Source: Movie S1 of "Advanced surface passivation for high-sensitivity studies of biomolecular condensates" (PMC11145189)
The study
The authors coat hydrophobic glass with a self-assembled layer of the surfactant Pluronic F127 (PF127) and test how biomolecular condensates, reconstituted from purified proteins, behave on it. There are no cells.

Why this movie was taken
It looks at condensates on PF127-treated glass, with no mention of the biotin-NeutrAvidin anchor points used in other experiments. The condensates are made of two engineered multivalent proteins, polySUMO and polySIM. Red is fluorescently labelled condensate protein, probably Atto 647N-polySIM (the caption does not name the dye). Rectangular areas were photobleached in condensates to leave a dark mark that can be followed. The two side-by-side panels have no condition labels and appear to be two fields of the same preparation; this is not stated. The microscope is not stated for this movie, but it is probably confocal. The printed clock runs from 0.00 to 380.36 s, which works out at roughly 5 s between distinct images. Scale bar 5 µm.

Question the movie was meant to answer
How do the condensates and their bleached marks behave over time on this surface?

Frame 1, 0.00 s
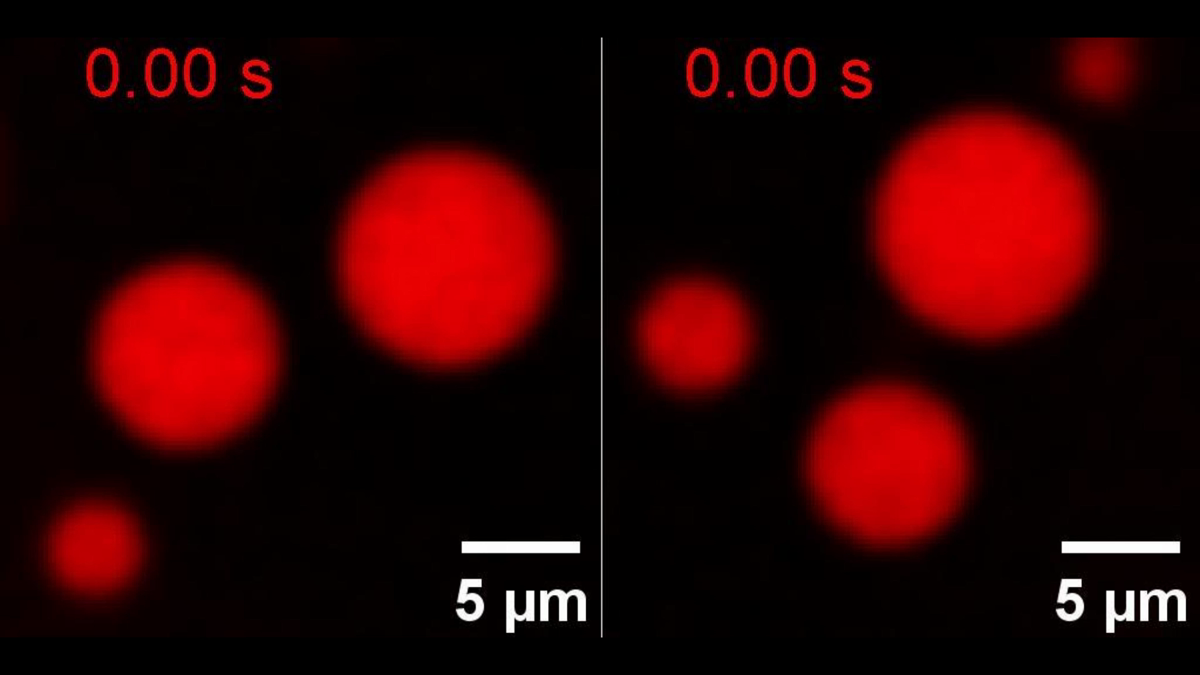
PolySUMO and polySIM have condensed into protein-rich droplets surrounded by a protein-poor solution. PolySUMO carries repeated SUMO domains and polySIM repeated SUMO-interaction motifs; each single bond is weak and reversible, but many repeats per chain crosslink into a network that separates from the buffer. As bonds break and re-form, molecules can move within a droplet and exchange with the solution, while interfacial tension rounds it up. On the glass, PF127's hydrophobic middle block is known to adsorb while its PEO arms extend as a hydrated brush, which should keep protein from sticking.

A bleached rectangle marks one group of molecules. If they mix with unbleached neighbours, the mark will blur and fill in; if they stay put, it will travel with the droplet and reveal whether the whole body drifts or rotates on the passivated surface.

No mark is visible yet. The droplets, about 4 to 10 µm across, are filled almost evenly with labelled protein, and the solution between them is nearly dark, so the label is strongly concentrated. Their circular outlines fit relaxed, liquid-like bodies, though a circular section alone cannot show how far they wet the glass. The smallest look dimmer, probably because less of them lies in the focal plane. Neighbours remain separate.

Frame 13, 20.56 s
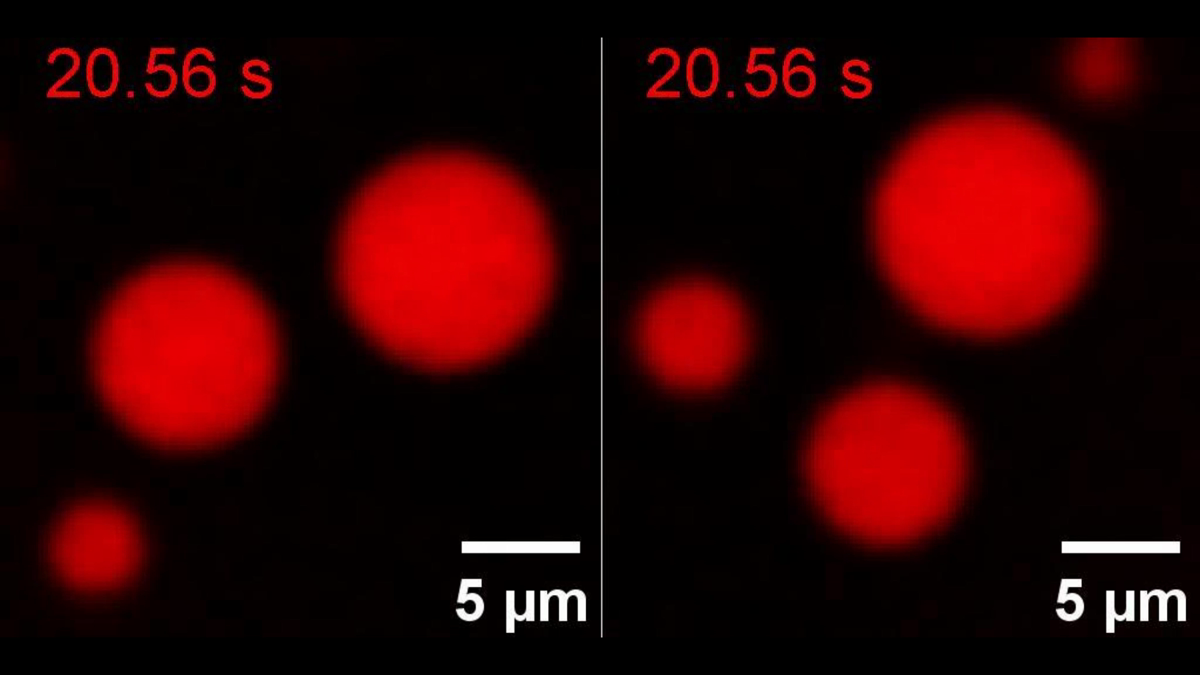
The condensates hold steady over these 20 s: none fuses, spreads, shrinks or visibly exchanges enough material with another to change size. Their outlines stay circular and the surrounding solution stays nearly dark, as expected if the dense and dilute phases are close to balance. Bonds may still be breaking and re-forming inside, but uniformly labelled protein would hide that turnover, and no bleached mark has appeared yet to reveal mixing or rotation.

Their centres shift by only about 0.1 to 0.2 µm, with no sustained drift. A free sphere 8 µm across in water would be expected to wander roughly 2 µm in this time, and the smaller droplets farther. Something therefore probably restrains them: drag close to the glass, a viscous solution, or weak residual adhesion through the PF127 brush. This movie cannot yet separate these, and low mobility alone does not mean that the protein wets the surface.

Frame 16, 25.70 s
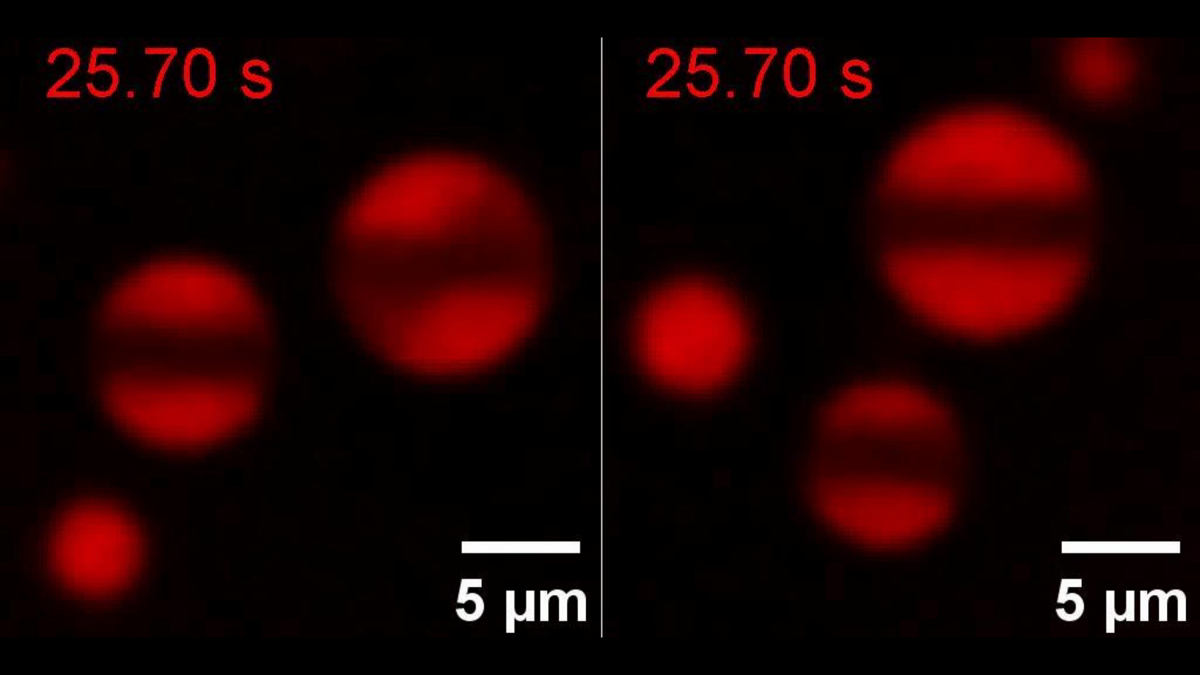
Bleaching has destroyed much of the fluorescence in a band across four larger condensates, giving each an internal mark while its protein should remain in place. The bands still have distinct edges, so bleached and unbleached protein have not mixed across the droplet in the few seconds or less since the pulse. That fits a network whose many SUMO-SIM bonds slow each chain, but it does not yet show arrest.

Three bands run nearly straight. In the largest condensate of the first field, a dark core is joined by fainter, oblique wings, as if the body turned counterclockwise while being bleached, carrying partly bleached protein out of the beam's path. Internal flow could shear the mark similarly. If it was rotation, firm adhesion to the PF127 surface becomes less likely for this droplet.

The unbleached caps also dim, while the small unmarked condensates do not, so stray bleaching light or some rapid mixing is likelier than weaker illumination. All outlines stay circular.

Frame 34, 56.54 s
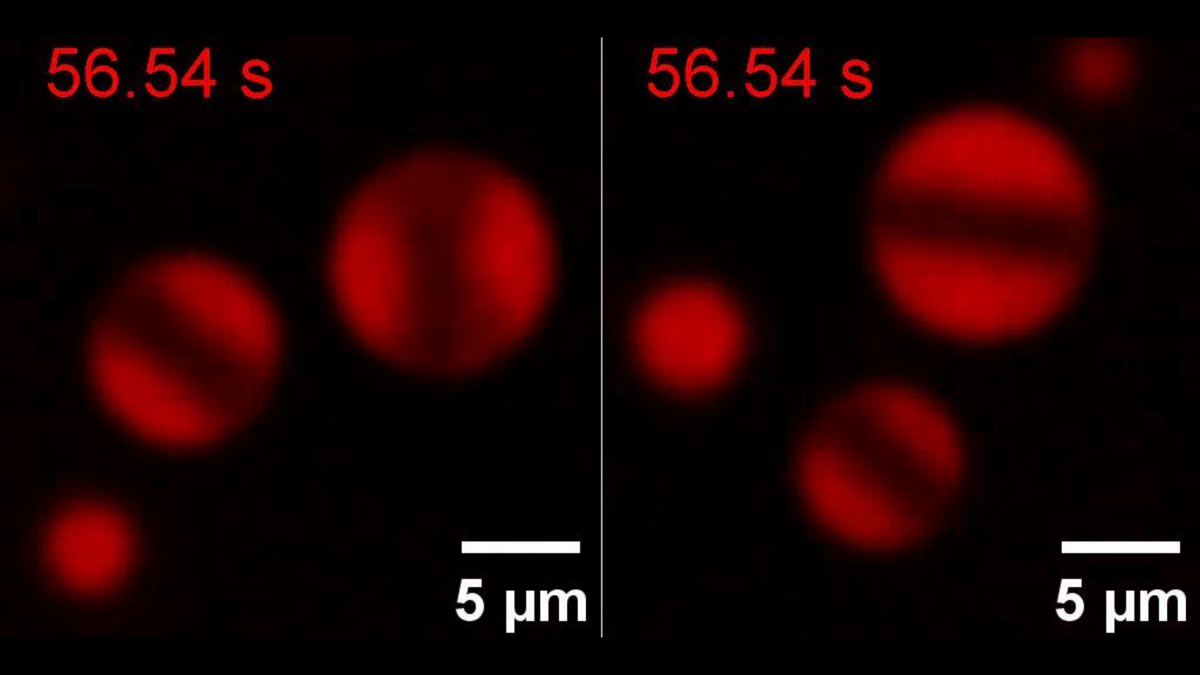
The marked condensates rotate on the PF127 surface largely as intact bodies, so firm adhesion over a broad contact is now unlikely. In the first field, the largest turns counterclockwise by about three quarters of a turn, unevenly, taking the shortest path between images; its neighbour rocks clockwise, back, then clockwise again. In the second field, the smaller marked condensate turns about 35° clockwise and the larger under 10°. Such independent turning rules out stage drift.

Thermal torque could explain the second field. In the first, steps of up to about 70° in 5 s exceed the roughly 7° expected for a free sphere that size in water, so weak local flow probably contributes. Centres shift by less than a micron, leaving a small pivot-like contact possible.

The bands soften but persist, so the SUMO-SIM network mixes slowly over microns. The largest condensate's wings turn with its core, favouring rotation during bleaching over internal shear.

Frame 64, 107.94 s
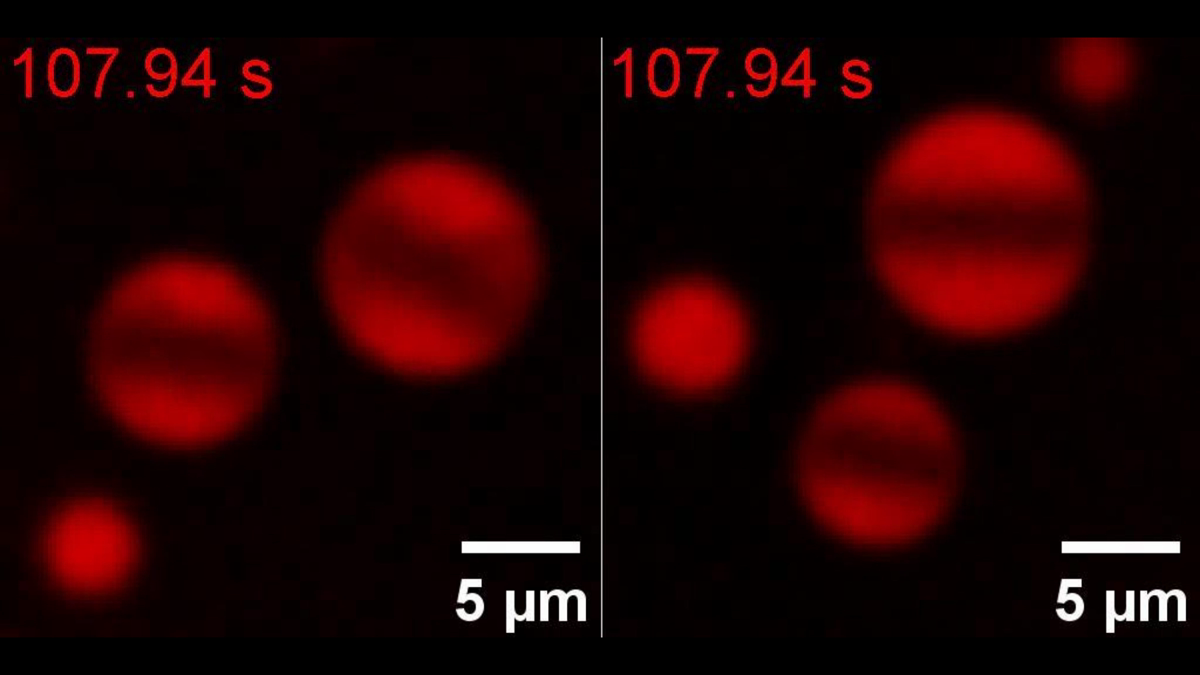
The first field's largest condensate keeps rotating counterclockwise as one body, by about 250° if each step took the shorter path, while its neighbour rocks both ways. Thermal torque on a free sphere that size in water would typically give only about 20° over this interval, so the persistent direction strengthens the case for a local driving flow, whose source is unknown. The droplet's centre also moves about 1 µm toward the neighbour, then partly back, weakening the earlier idea of a fixed pivot on the PF127 brush.

In the second field, the smaller marked condensate turns clockwise, then back past its starting angle, as thermal motion could produce; the larger barely turns, so its attachment remains unresolved.

The bands blur further yet survive some 80 s after bleaching. That suggests an effective diffusion coefficient of roughly 0.01 µm²/s or less: SUMO–SIM bonds probably let chains rearrange, but far more slowly than the most mobile droplet rotates.

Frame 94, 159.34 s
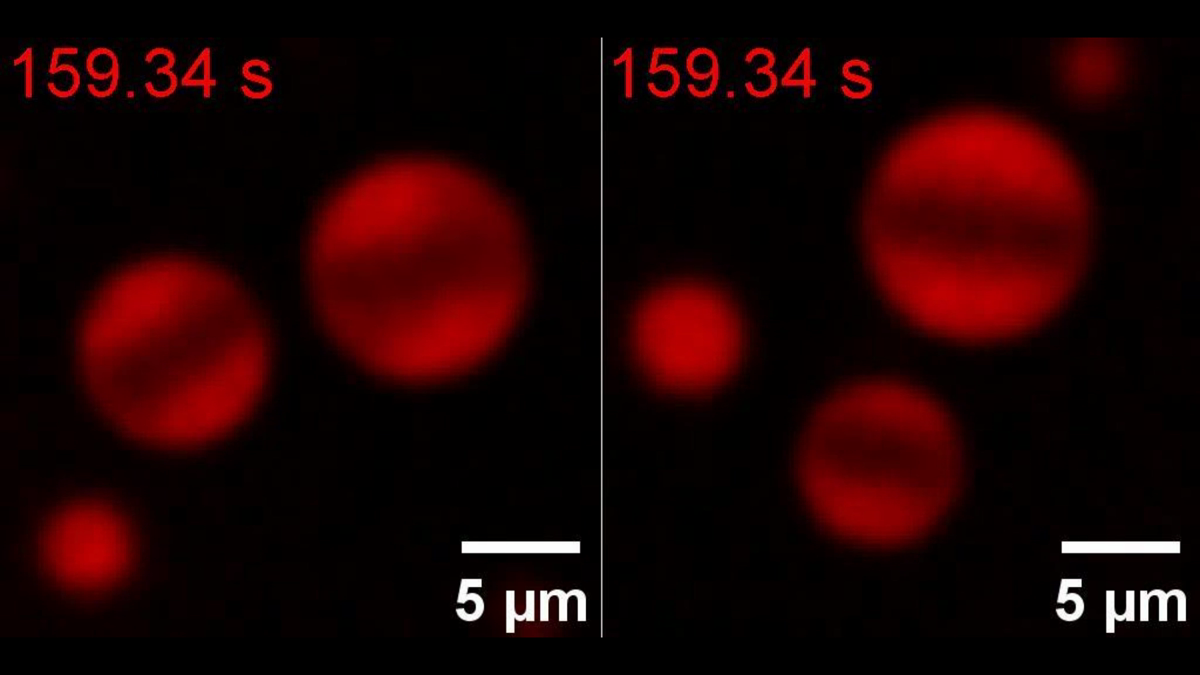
The first field's largest condensate loses its steady counterclockwise bias. It rocks back and forth by about 30° until 123 s, turns about 80° counterclockwise by 134 s, then holds nearly still until 149 s. It next turns another 25° counterclockwise and ends with a jump of about 60°, clockwise if it took the shorter path. A constant one-way flow therefore no longer fits. Several steps still exceed the roughly 7° expected thermally in water, so changing local flow remains likely, on a PF127 surface that at times scarcely resists turning. Its neighbour ends about 40° counterclockwise of where it began this interval, so the two are not coupled.

In the second field, the larger condensate tilts about 8° clockwise, within thermal range. That argues against a fully locked contact, though weak adhesion or drag could still slow it.

The bands remain recognisable about 135 s after bleaching, lowering the rough mixing estimate to a few thousandths of a µm²/s. In most, the ends at the droplet surface now refill faster than the middle, so some unbleached protein probably enters from the dilute phase as SUMO–SIM bonds release and rebind chains. The smaller marked condensate in the second field shows the weakest band, perhaps from mixing or out-of-plane tilting.

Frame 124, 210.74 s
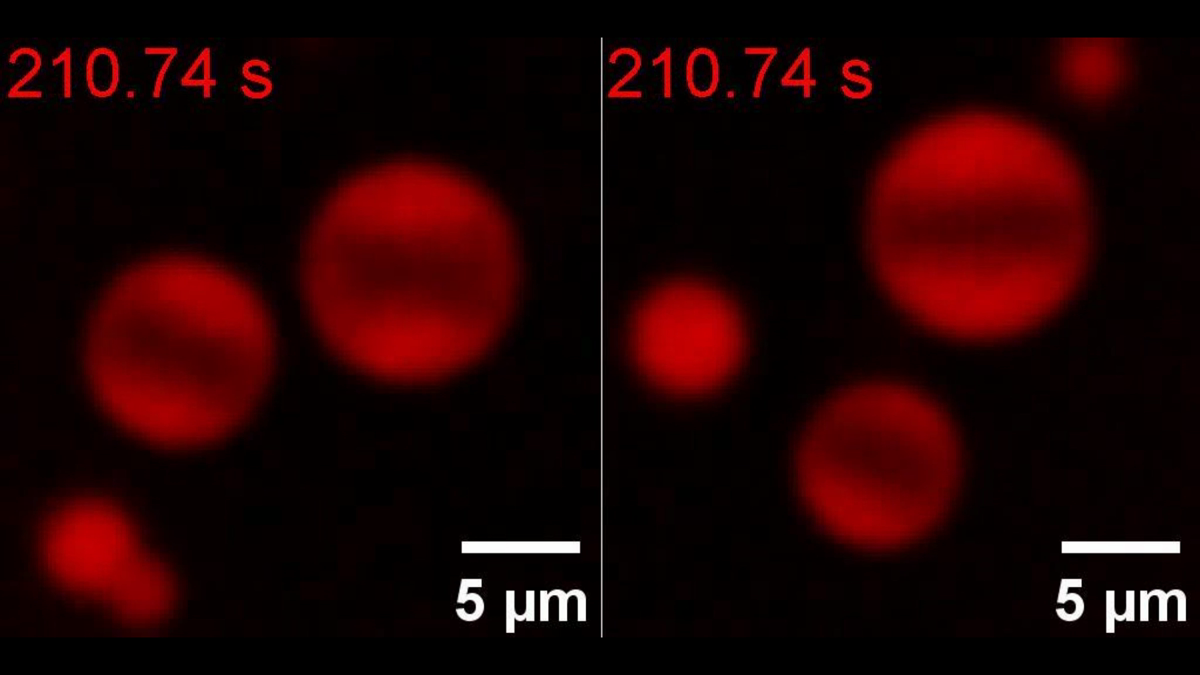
A small condensate, about 2.5 to 3 µm across, wanders into the first field and by 206 s reaches the unmarked droplet, so the PF127 surface lets small bodies travel far enough to meet. It covers about 12 µm in 31 s, zigzagging in steps of roughly 2 to 5 µm. A free sphere that size in water would typically move just under 2 µm per step and 4 to 5 µm overall, so local flow probably carried it part of the way. This mobility makes a highly viscous solution an unlikely reason for the larger droplets' limited drift; drag or weak adhesion at the glass fits better, and the droplet it reaches has itself hardly moved since the start.

The pair touches or overlaps in projection, swinging together while a waist remains, so they have not rounded into one droplet.

The marked condensates still turn independently. The first field's largest turns about 40° clockwise by 175 s and then mostly stays within 10–20° of that angle, while its neighbour swings about 50° clockwise between 175 and 190 s. The second field's larger one tilts up to 20° counterclockwise and partly back. Their bands remain recognisable about 185 s after bleaching, so internal mixing stays slow.

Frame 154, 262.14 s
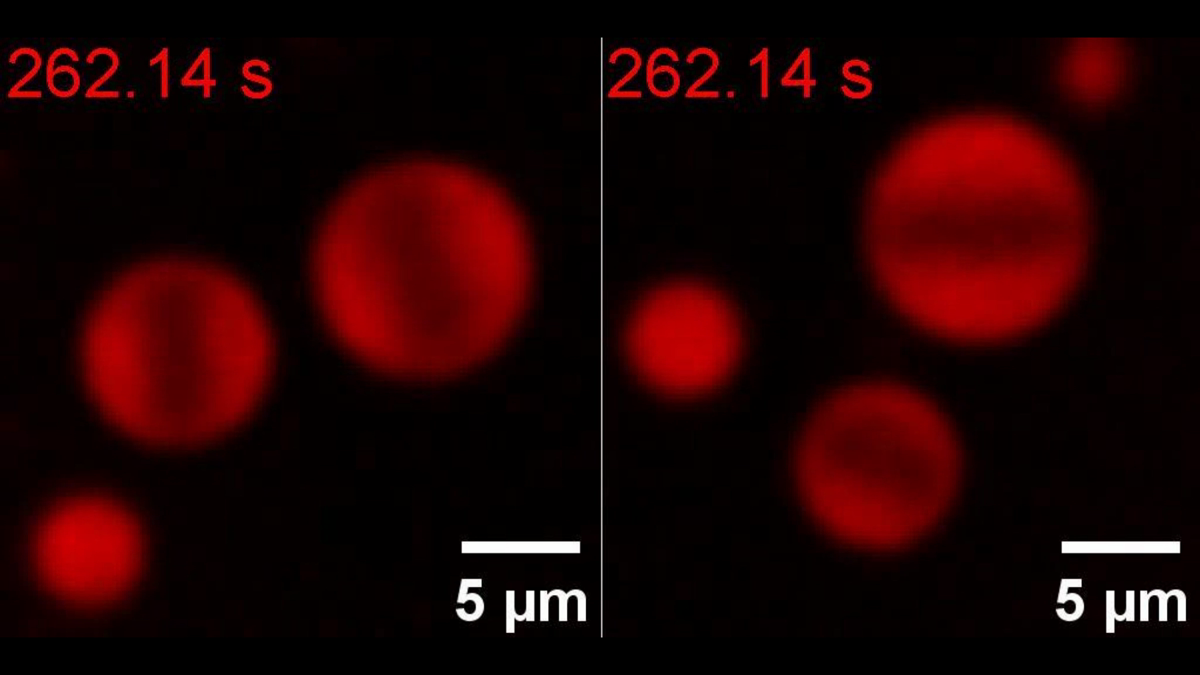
The unmarked droplet and its small visitor fuse, so these condensates still behave as liquids on the PF127 surface. The waist fills by about 216 s, the body is oval at 226 s and round by about 240 s. It stays round and slightly larger, which fits merging better than overlap in depth or a brief touch. Interfacial tension probably drives it: SUMO–SIM bonds break and re-form, letting the network flow to reduce its surface. The excess elongation decays over roughly 10 s at this 5 µm scale, which indicates slow flow, about two seconds per micron. Bulk flow can reshape droplets while the bleached bands blur only slowly by diffusion.

In the first field, the smaller marked condensate turns about 65° clockwise, nearly all before 242 s. The largest stays nearly still until about 242 s, then turns clockwise too, by about 70° in 20 s, some 50° of it after 252 s, shifting about 0.5 µm away from its neighbour. That burst exceeds the thermal expectation in water; intermittent flow, or release from a weak contact, could explain it. The second field's larger marked condensate barely turns, while the smaller rocks by 10–20° with no net rotation, as thermal motion could produce.

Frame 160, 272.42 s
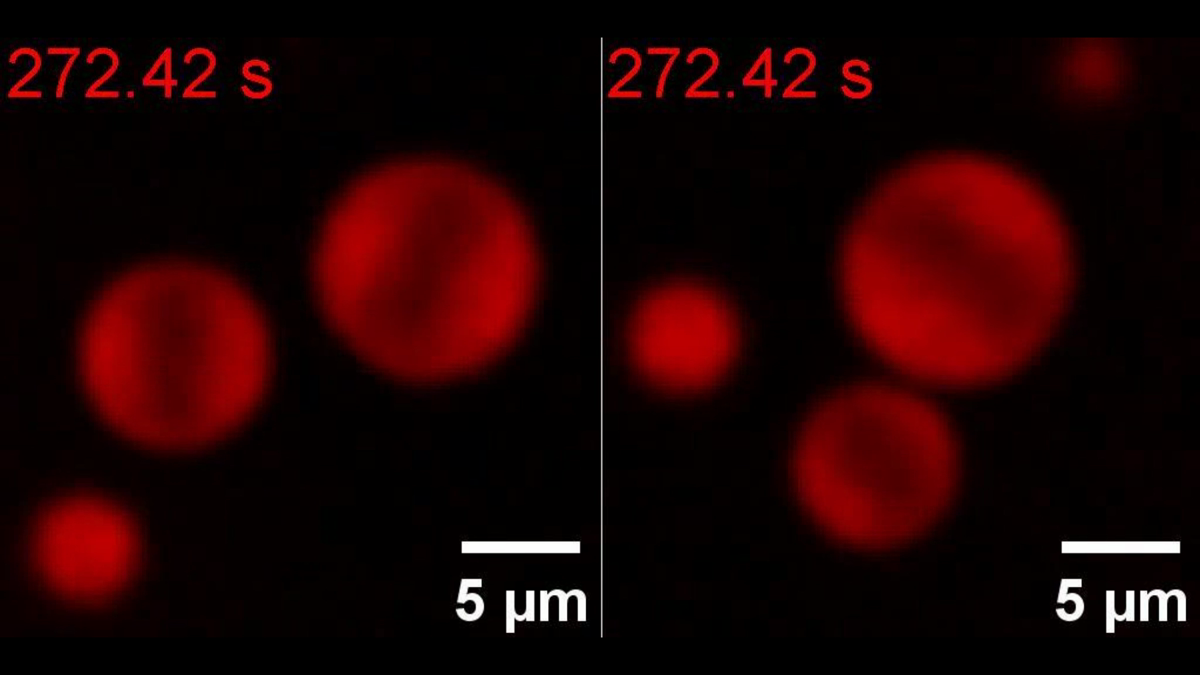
The second field's larger marked condensate breaks from its long near-stillness, so its contact with the PF127 surface was not permanent. It shifts about 0.6 µm by 267 s while barely turning, then roughly 1.6 µm more by 272 s, swinging about 40° clockwise. The unmarked neighbour stays in place, excluding stage drift. The turn far exceeds the roughly 6–7° expected thermally in water over 5 s; the shift is large for thermal motion near a wall but less decisive alone. Release of a weak attachment could explain the sudden onset, but release alone supplies no push, so local flow probably contributes.

It now lies beside the smaller marked condensate, touching it within the resolution. The smaller one turns about 25° clockwise by 267 s, before contact. Both outlines stay round with no neck, so fusion is not evident; a thin film of solution may still separate them.

In the first field, the largest condensate turns another 45° or so clockwise by 267 s, then nearly stops, supporting intermittent driving. Its neighbour's band hardly moves, so the two remain uncoupled.

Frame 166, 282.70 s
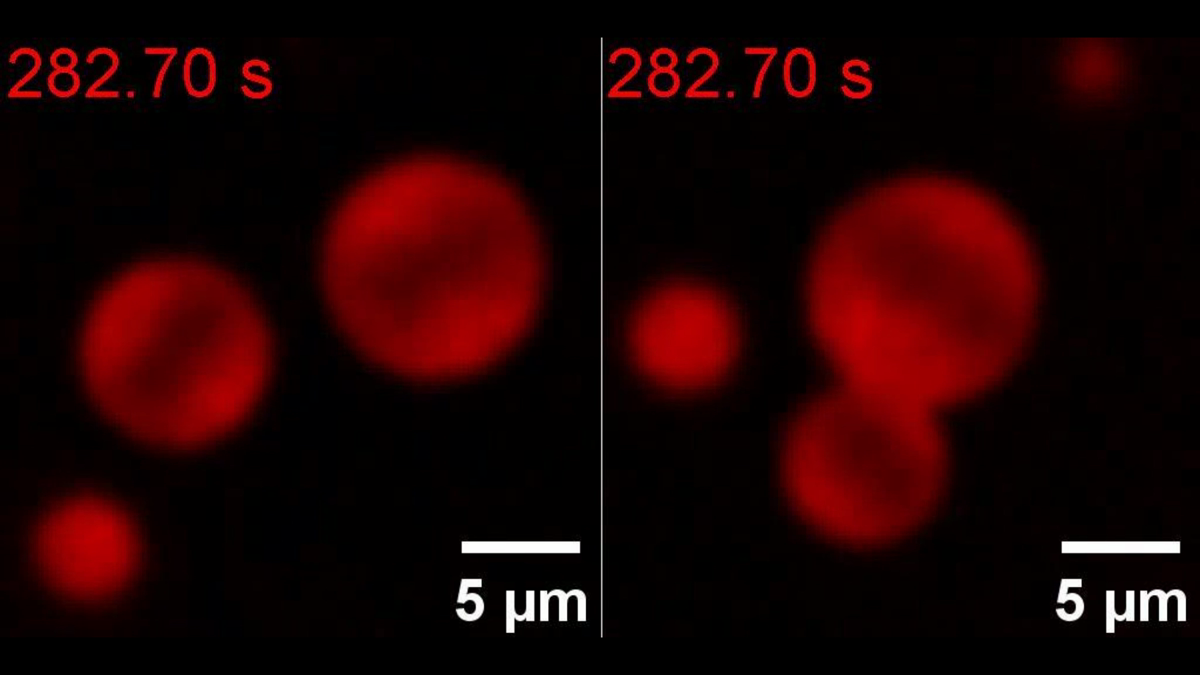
In the second field, the two marked condensates begin to coalesce, so the solution film suspected between them has probably drained and let their SUMO–SIM networks join. The larger moves about 1.7 µm toward its neighbour, and the boundary is blurred by 278 s. By 283 s labelled protein bridges the junction in a neck roughly 4 µm wide, with smooth concave sides. Their centres are now about 1 µm closer, less than the sum of their radii. This fits fusion better than overlap in depth, though rounding would be the stronger proof.

Interfacial tension should widen the neck, but the network must flow to follow it; this pair is larger than the earlier one and may take tens of seconds to round up. Both bands remain recognisable, so they can track that flow. Bright protein from the larger droplet's cap already reaches the neck.

In the first field, the largest condensate turns about 35° clockwise, mostly by 278 s; its neighbour follows afterward by about 40°, again more than thermal torque in water would usually give.

